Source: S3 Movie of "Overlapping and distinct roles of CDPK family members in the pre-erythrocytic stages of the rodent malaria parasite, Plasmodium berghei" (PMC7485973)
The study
The authors tag CDPK1, CDPK4 or CDPK5 with an auxin-inducible degron (aid) and an HA epitope, so that adding auxin (IAA) causes the tagged kinase to be degraded. They then test what each kinase does in sporozoites, the stage taken from mosquito salivary glands, and in liver stages.

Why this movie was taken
It is the vehicle control for the CDPK1 motility assay. CDPK1-aid-HA sporozoites were kept for 90 min at room temperature with vehicle (1% ethanol, no IAA), mixed with BSA, spun onto an optical-bottom 96-well plate and filmed at 37°C on a laser scanning confocal microscope with a 20x objective. The sporozoites express CFP (cyan), which marks the parasite and does not report kinase activity or calcium. Single panel. The methods give 90 frames at 1 per second, about 90 s in all; no clock or scale bar is visible in the frames supplied.

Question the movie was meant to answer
How do sporozoites of this line behave on the substrate without IAA, for comparison with IAA-treated ones?

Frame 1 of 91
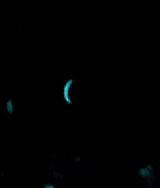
A salivary-gland sporozoite has settled flat against the well bottom, its CFP-filled body bent into the crescent typical of this stage. In sporozoites generally, that curve is held by an asymmetric set of microtubules and the inner membrane complex under the plasma membrane. Between these two membranes, myosin A anchored in the glideosome drives short actin filaments rearward. The filaments are coupled to adhesins such as TRAP, which micronemes secrete at the apical end, so the cell glides forward without changing shape, usually in circles on a flat substrate. Albumin and warmth stimulate this, with calcium signalling promoting secretion and probably motor function. CDPK1 is a candidate calcium effector, known to phosphorylate motor components such as GAP45 and MTIP in related work.

Here, without IAA, CDPK1-aid-HA should remain, so the movie sets the baseline for the kinase-depleted cells. The sharp outline along the whole crescent suggests that the parasite lies in one plane, as attachment would require, but one frame cannot show whether it is gliding or which tip is apical. The fainter, blurred bodies around it are probably sporozoites lying out of focus or poorly attached, or gland debris; CFP alone cannot tell whether they are viable.

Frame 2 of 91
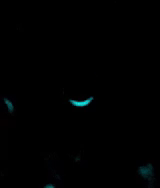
The sporozoite is probably gliding, advancing about one body length along the curve set by its own shape. Its rear tip now lies close to where its front tip was, the crescent keeps its bend, and its concave side still faces the same centre. A simple in-plane pivot on the shared end would have left the body bowed the opposite way. By the shortest path the turn is counterclockwise in this view, making the end now farthest from the old position the probable apical end. This fits adhesins being released behind while new ones engage in front, driven by myosin A.

Sporozoites typically glide at 1–3 µm/s, so a body length (about 10 µm) in a nominal second is too fast; the true interval may be longer, and I would not calculate speed from it. The fainter neighbour shows more of one end while its other end stays put, perhaps tilting on a partial attachment. The remaining faint bodies show no clear displacement.

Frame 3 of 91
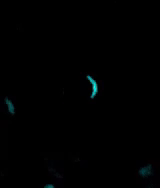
The sporozoite is now clearly gliding in a circle. For a second interval it has advanced about one body length, its rear tip taking the place its front tip just left and its long axis turning roughly a quarter-turn in the same counterclockwise sense. The concave side still faces the circle's centre, so drift or pivoting on one end is unlikely, and the leading tip is more firmly the apical one.

The similar advance each time suggests steady traction, with adhesion sites probably forming in front and being released behind as myosin A drives actin and its linked adhesins rearward. The body keeps its overall length and width, as a stiff cortex should. Its front half looks straighter, perhaps because the cell flexes slightly as it grips, but that cannot be resolved here.

The faint neighbour shifts slightly without travelling, so CFP-positive parasites in the same well differ in motility. This vehicle-treated parasite is motile, as expected if CDPK1 is intact, but its motion does not show what CDPK1 contributes.

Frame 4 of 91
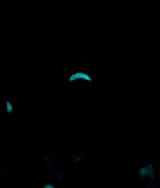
The sporozoite keeps gliding around the same circle. It has turned about 75° further counterclockwise, a little less than in the first two steps, with its rear tip now just behind where its front tip was and its concave side still facing the centre. It has covered nearly three-quarters of a circuit in three intervals, with no stall, slip or reversal between the sampled positions. This orderly path suggests that rearward actomyosin force on the adhesins is matched by their timely release at the back, since a failure of release would probably stall the parasite or make it pivot.

The body is an even arc again, so the straighter front half I noted earlier did not persist and may have been a brief flex or an imaging effect. Its width has not changed appreciably.

The faint neighbour remains in place with a more compact outline but nearly the same total CFP, consistent with tilting on a partial attachment rather than losing its contents. The other faint bodies still do not travel.

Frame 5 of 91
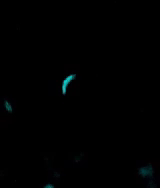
The sporozoite keeps gliding counterclockwise and has nearly closed its first circle in four intervals, with its apical end still a little short of where it began and its concave side facing the same centre. This step is the shortest so far, about three-quarters of a body length and a turn of roughly 70°, so the rearmost part of the body still overlaps where the front was. After two full quarter-turns, the last two steps have each been shorter. In other work, gliding cycles between slow build-up of adhesion sites and fast movement over them (PMC12583564). Slower release at the rear could explain the shorter step, but uneven frame timing could too.

The rear tip looks fainter than the front, perhaps because it is lifting slightly from the substrate while the front stays gripped; CFP does not show adhesion directly. The neighbouring parasite dims and tilts a little without travelling, and the other faint bodies stay where they were.

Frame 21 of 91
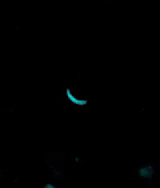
The sporozoite is still gliding counterclockwise around almost the same circle, sustaining the cycle of adhesion, rearward actomyosin pull and release. In the latest circuit each step covers about one body length and slightly more than a quarter-turn, with the rear tip arriving where the front tip had been, so a full circle now takes a little under four intervals. It has completed just over four circles since the last note without a stall or reversal. The shorter step I noted last time was therefore not the start of a lasting slowdown.

The circle has shifted sideways by only about a tenth of a body length, perhaps from slight slips or uneven adhesion release. Its stable radius fits a path set by the rigid, curved cortex.

The dim neighbouring parasite shifts slightly and fades over several frames, and by frame 11 it is gone. That gradual loss suggests a partial attachment giving way and the cell drifting out of focus, though lysis with loss of CFP is possible. The other faint bodies have not travelled, so sustained gliding here still rests on one cell.

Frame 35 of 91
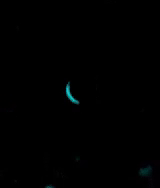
The sporozoite keeps gliding counterclockwise around essentially the same circle, with no sign that its motor or adhesion is tiring. It completes almost four further circles, turning slightly more than a quarter-turn at every step, about 100° on average. No pause or reversal appears, and the pace is slightly quicker than at the start.

Such similar steps suggest that adhesin supply at the apical end, myosin A-driven transport and release at the rear are roughly in balance. In other work, sporozoites whose TRAP cannot be shed by rhomboid-type cleavage glide slowly and appear stuck (PMC3406075), so shedding probably contributes to release here. The unchanged circle and crescent again point to the stiff cortex setting the path, and the steady CFP suggests an intact cell.

The dim neighbour has not returned and the other faint bodies have not travelled, so the vehicle baseline still rests on this one gliding parasite.

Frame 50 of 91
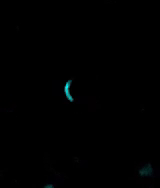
The sporozoite is still circling counterclockwise on nearly the same track and completes almost four more circles, but its glide hesitates briefly. Just before the end of the interval one step covers less than half a body length, with a turn of only about 40°, after a slightly short step before it. The next three each cover about a body length and about a quarter-turn or slightly more. That single step keeps the circuit just short of closing, and recovery is immediate, so this was no lasting loss of drive.

It is a deeper slowing than the short steps of the first circuit, which suggests that intermittent slowing is part of this parasite's motion. Delayed release of a rear adhesion, briefly resisting myosin A's pull, is a plausible cause, but irregular frame timing could look the same. The parasite does not turn back at the hesitation, so the apical end keeps the lead.

The crescent's bend, the circle's size and the CFP signal show no lasting change, consistent with an intact cell and a stiff cortex. The other faint bodies still do not travel.

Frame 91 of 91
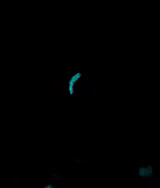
The sporozoite ends the film still gliding counterclockwise, after almost ten more circles, but its pace falls late in the film. It first needs about 3.6 frames per circle and then, from frame 65 onward, about 4.3. It slows for one step near frame 82 and more strongly in its last circuit, where it turns about 70°, then only about 25°, and recovers with two turns of about 80°. That circuit finishes more than a quarter-turn short. Rear adhesions that resist release could hold the cell back until myosin A's pull overcomes them, although uneven frame timing remains possible. The stillness at frames 64–65 is one repeated picture, not a pause.

The quick recovery argues against a failing motor. The circle slips by about a fifth of a body length at the end, yet its size barely changes, as expected if the stiff cortex still steers. The slight kink in the body may come from scanning a moving cell. CFP falls by about a tenth, less than in the stationary bodies over the film, so bleaching can explain it.

From frames 56 to 66 a CFP-positive body appears close to where the neighbour was lost, lengthens, shortens and vanishes, and another crosses briefly at frames 76–78. Neither follows a circle. They are probably weakly attached or floating sporozoites tumbling through focus, and one may be the lost neighbour. Without IAA, this line can therefore glide persistently with occasional slowing, but one motile cell gives no motile fraction.

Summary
An attached sporozoite glides because myosin A, anchored beneath the plasma membrane, pushes actin and its linked adhesins rearward. Its stiff, curved cortex turns that traction into circles. Followed through every frame, this parasite circles counterclockwise throughout and completes almost 23 circuits, advancing about one body length and a quarter-turn per frame. A circuit takes about 4.0 frames until frame 17, about 3.6 between frames 17 and 45, about 3.8 to frame 64 and about 4.3 after frame 65. The parasite hesitates at frames 46–47, slows at frame 82 and nearly stops at frames 88–89, recovering each time. The apparent stop at frames 64–65 is a repeated picture. The track stays within a small fraction of a body length of its first circle until a slip of about a fifth of a body length at the end. The dim neighbour fades out between frames 6 and 10. Other CFP-positive bodies appear briefly at frames 56–66 and 76–78 without circling. I give times in frames because 1 s per frame would imply about 10 µm/s, whereas sporozoites glide on glass at 1–2 µm/s (PMC12884444).

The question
The movie answers this partly. Without IAA, a sporozoite of this line can attach, glide in tight circles and keep going to the end of the film. Frames 1–5 show the first circuit, frames 21, 35 and 50 its continuation, and frame 91 the parasite still gliding. Ethanol vehicle and the degron tag therefore do not abolish motility in this cell. Vehicle-treated cells in the companion CDPK4 and CDPK5 movies also circle counterclockwise at about a quarter-turn or more per frame. In the companion IAA movie of this CDPK1 line, several parasites pivot or wave near one spot and none completes a circle, but a handful of cells in one field cannot establish CDPK1's role. This movie cannot give the fraction of motile sporozoites, because only one clearly gliding cell is seen, or a reliable speed. It does not show CDPK1 protein, so its retention is assumed.

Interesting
1. The parasite speeds up mid-movie, then slows, with the strongest hesitation at the end. Motor drive or adhesin supply may rise and decline, or rear release may become slower. I am fairly sure of the change in frames per circuit, but unsure of its cause because frame timing is uncertain. Time-stamped imaging of many cells, with traction or interference-reflection microscopy, could test this.

2. The parasite never reverses its turning sense, even when it slows. In other work, sporozoites mostly circle counterclockwise, which probably reflects chirality in the cortex or its microtubules (PMC12884444). I am confident of the direction here, because the shortest steps also run counterclockwise, although one cell shows no bias and optics could mirror it. Faster imaging of many parasites, including tubulin or cortex mutants, would test this.

3. The neighbour tilts, dims and disappears, and a similar body later appears close to the same place while this cell keeps gliding. It may lack enough secreted adhesins for firm attachment, or it may have died. I am sure only that these bodies enter and leave view without circling; whether they are the same parasite is unknown. Viability dye, calcium imaging and surface TRAP staining could separate these possibilities.

